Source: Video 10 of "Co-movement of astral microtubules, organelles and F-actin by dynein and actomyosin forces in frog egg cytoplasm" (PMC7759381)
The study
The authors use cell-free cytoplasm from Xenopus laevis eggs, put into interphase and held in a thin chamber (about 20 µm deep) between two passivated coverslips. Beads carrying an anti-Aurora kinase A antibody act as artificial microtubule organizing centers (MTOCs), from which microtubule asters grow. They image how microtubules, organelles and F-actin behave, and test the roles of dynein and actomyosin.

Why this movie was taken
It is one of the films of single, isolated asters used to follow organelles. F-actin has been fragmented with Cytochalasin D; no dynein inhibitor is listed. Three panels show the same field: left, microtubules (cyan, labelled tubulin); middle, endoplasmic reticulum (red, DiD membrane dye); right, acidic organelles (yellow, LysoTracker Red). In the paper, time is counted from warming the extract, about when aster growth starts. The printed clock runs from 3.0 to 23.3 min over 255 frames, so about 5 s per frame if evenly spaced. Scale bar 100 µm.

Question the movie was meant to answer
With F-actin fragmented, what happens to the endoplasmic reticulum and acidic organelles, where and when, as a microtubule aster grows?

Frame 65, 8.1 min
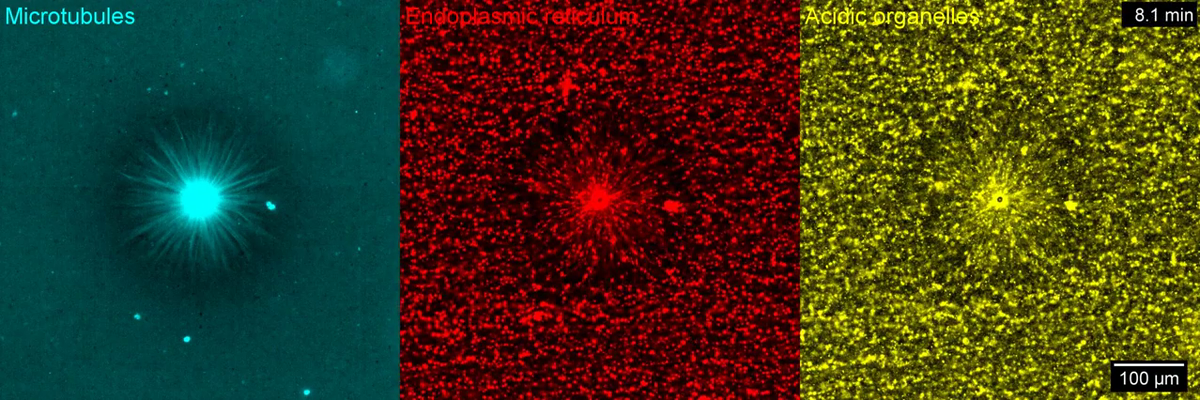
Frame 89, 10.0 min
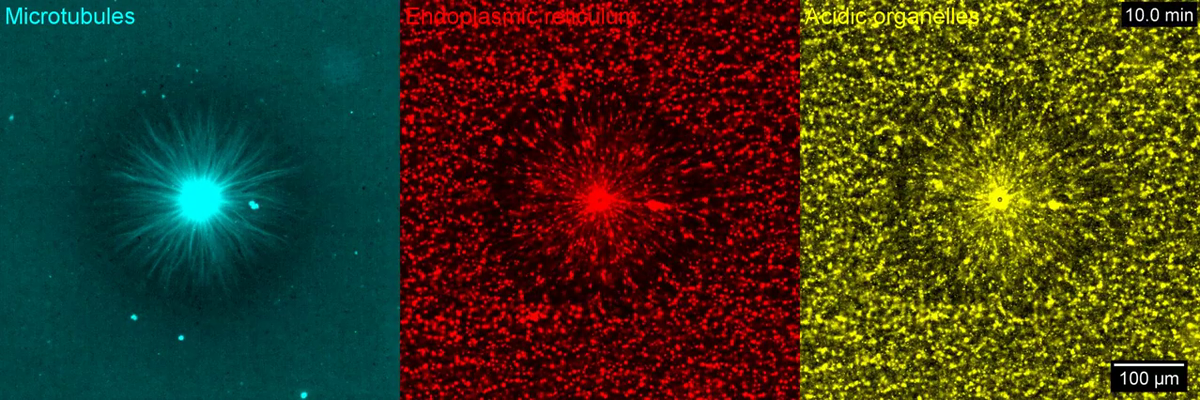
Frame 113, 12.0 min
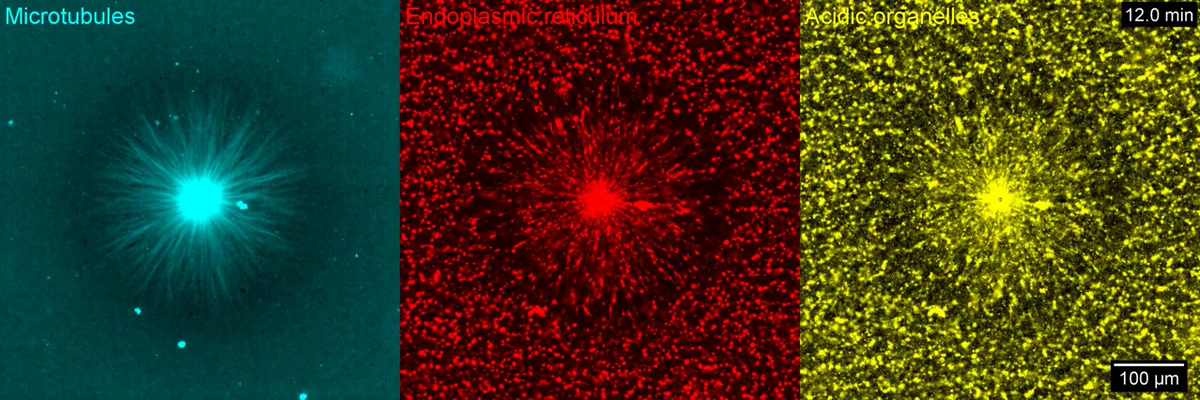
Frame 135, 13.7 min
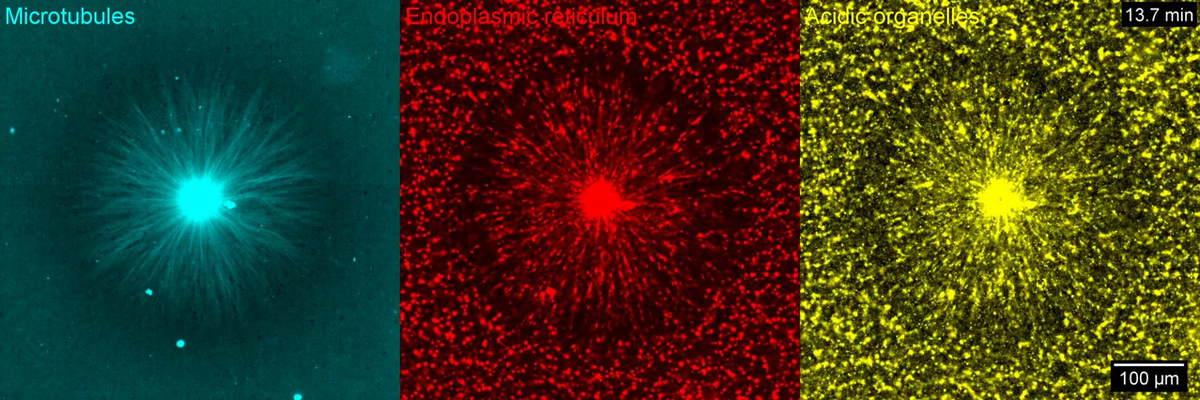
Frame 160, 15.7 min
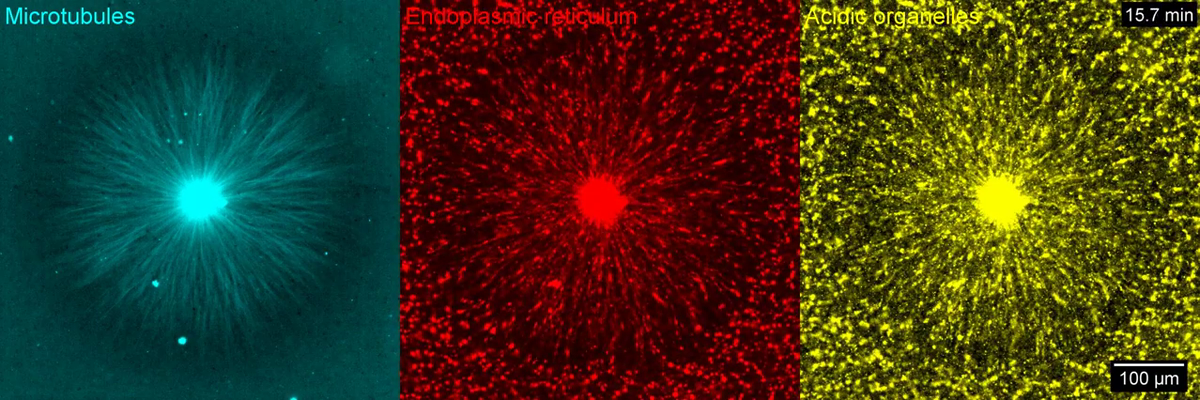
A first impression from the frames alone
Transport is brief: organelles burst inward at the edge, then nearly stall although microtubules remain. ER moves at 0.15-0.3 µm/s as the edge passes, then slows below 0.1 µm/s, and by 21 min most creeps at 0.03-0.05 µm/s on tracks that are still present and still radial. Acidic organelles burst at the same place, somewhat slower. Continuous dynein transport on persistent tracks would be expected to keep emptying the aster, yet the depleted ring refills and organelles stay spread throughout. This suggests a local balance develops behind the front, through opposing kinesins, linkage of ER into a network, crowding, or organelles anchoring to the microtubule gel. The stall may be how an aster distributes organelles through its volume instead of collecting them all at its centre. That purpose is a guess.

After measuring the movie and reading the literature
Organelles surge at aster edge, then slow
As a growing star of microtubules reaches them, membranes rush inward and then slow within a few minutes, almost stopping far from the centre but not near it, which is the main organelle result the source paper already reports.

The near-stall is not aster-wide. Endoplasmic reticulum dropped below half its local peak speed within 5-7 minutes in 261 of 261 windows beyond 150 µm and 86 of 96 at 110-150 µm, but only 39 of 109 at 70-110 µm. Near the centre it goes on flowing inward at about 0.05-0.09 µm/s. These are windows in one aster.

With that limit, the observation holds. At 186 µm ER falls from 0.28 to 0.025 µm/s in about eight minutes. Lost contrast does not explain it: 108 of 111 followed patches have a late median below half their peak. A harsher rule, using each patch's fastest late minute, passes 78 of 111. Acidic organelles do the same, more slowly, though their texture overlaps with ER. The depleted ring refills.

The pattern repeats in 2 of 2 other cytochalasin organelle movies, strongly in Video 11 and about two-fold in Video 8. One dynein-inhibited panel has no inward burst, but it does have whole-field outward drift. I recovered no burst in two actin-intact movies, where the paper's more sensitive mass-transport method finds one in 7 of 11 extracts.

The cause is untested here. Dynein beads keep speed in cytochalasin (0.71, 0.68 µm/s, 12 moving tracks), which favours organelle-specific drag or a brake. Against a simple arrival-triggered brake, the late creep follows clock time better than time since microtubule arrival, and the independent arrival test is weak (rho 0.15). A visible two-way balance is not seen: 0-2% of ER windows behind the front move outward, but small opposing steps are beyond this sampling. That organelles are spread 'on purpose' is untestable here.

The paper already says this. Its abstract gives burst, halt, constant bead speed and brakes. Figure 7G-J plots this experiment, with a slow inward interior visible in the PIV; the text disfavours kinesins and crowding, with Figure 6C and Figure 7-supplement 3 in support.

A weak lead remains: microtubule texture also drifts inward in Videos 10 and 11, whereas the paper describes outward sliding. Dynein contracts stabilised microtubule networks in frog extract. But Video 12, free of organelle dye, shows almost none, and Video 11 gives some implausible microtubule speeds. I do not claim it. The finding is ordinary: it is the source paper's own result.

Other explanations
1. Apparent slowing from lost contrast (stated refuter): rejected for most patches (108 of 111 by median, 78 of 111 by the harsh rule) and late correlation is 0.87-0.9; <5%.

2. Opposing kinesins in balance: 0-2% of ER windows behind the front go outward, and late motion energy is biased inward, 0.162 against 0.057, transverse 0.125/0.116. Individual two-way steps below the 4.8 s, 1.4 µm sampling are untested. In CC1+CytoD there is outward drift, but it extends outside the aster and falls to 0.00-0.015 µm/s; not evidence of motors. 10%.

3. Crowding: paper's Figure 7-supplement 3 shows dextran lowered only within about 50 µm of the MTOC, by <10%. Slowing is strongest far from the centre, the wrong place for this. 5%.

4. Ageing of the extract as main cause: clock time is a strong covariate of the creep; but inner radii slow while the edge is still bursting. 12%.

5. Shared inward drift of microtubules. FOR: MT texture with ER/acidic texture regressed out moves in 0.04-0.06 µm/s at 64-116 µm, frames 160-190, falling slightly later; Video 11 MT, ER and mitochondria all about 0.05-0.06 at 14.7-16.6 min; 54 of 61 tubulin-spot tracks inward, 7 outward, with duplicates and possible cargo aggregates. AGAINST: Video 12 CytoD, without organelle dye, 0-0.02; MT-ER correlation to 0.2 in Video 10 and 0.3 in Video 11; Video 11 MT at 10-13 min is implausibly faster than ER (0.12-0.18), so MT PIV is unreliable. 13% as a main contributor.

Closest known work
PMC7759381 (source, opened): the same movie, with burst, slowing and candidate causes. What is left as new is small: counts showing that slowing is near-complete beyond 150 µm but not inside 110 µm, in one aster.

PMC4764591 (opened by keyword): dynein-dependent contraction of taxol-stabilised microtubule networks in Xenopus extract; bears on the possible MT drift, but no growing interphase aster and no organelle burst in the passages read.

PMC13640693 (2026 preprint, opened by keyword): actin-intact cycling extract as a composite gel with co-moving organelles; no edge burst and stall in the passages read.

PMC3698173 (abstract in search results only): cargo transport by dynein centring centrosomes.

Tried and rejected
1/r late flow (constant-flux sink): exponent -0.15 at 18-20 min, -1.01 at 20-22, -1.39 at 21-23.3, so only a passing coincidence. First pass on Videos 9 and 11 gave zero speed because frames repeat; redone on unique frames. First spectrum script failed; rerun with a synthetic control that recovered 0.32 µm/s. Steep straight kymograph lines suggest rare fast objects inside the aster; not counted. The first track criterion, 132 of 134, was biased and has been replaced by 1-min speeds.

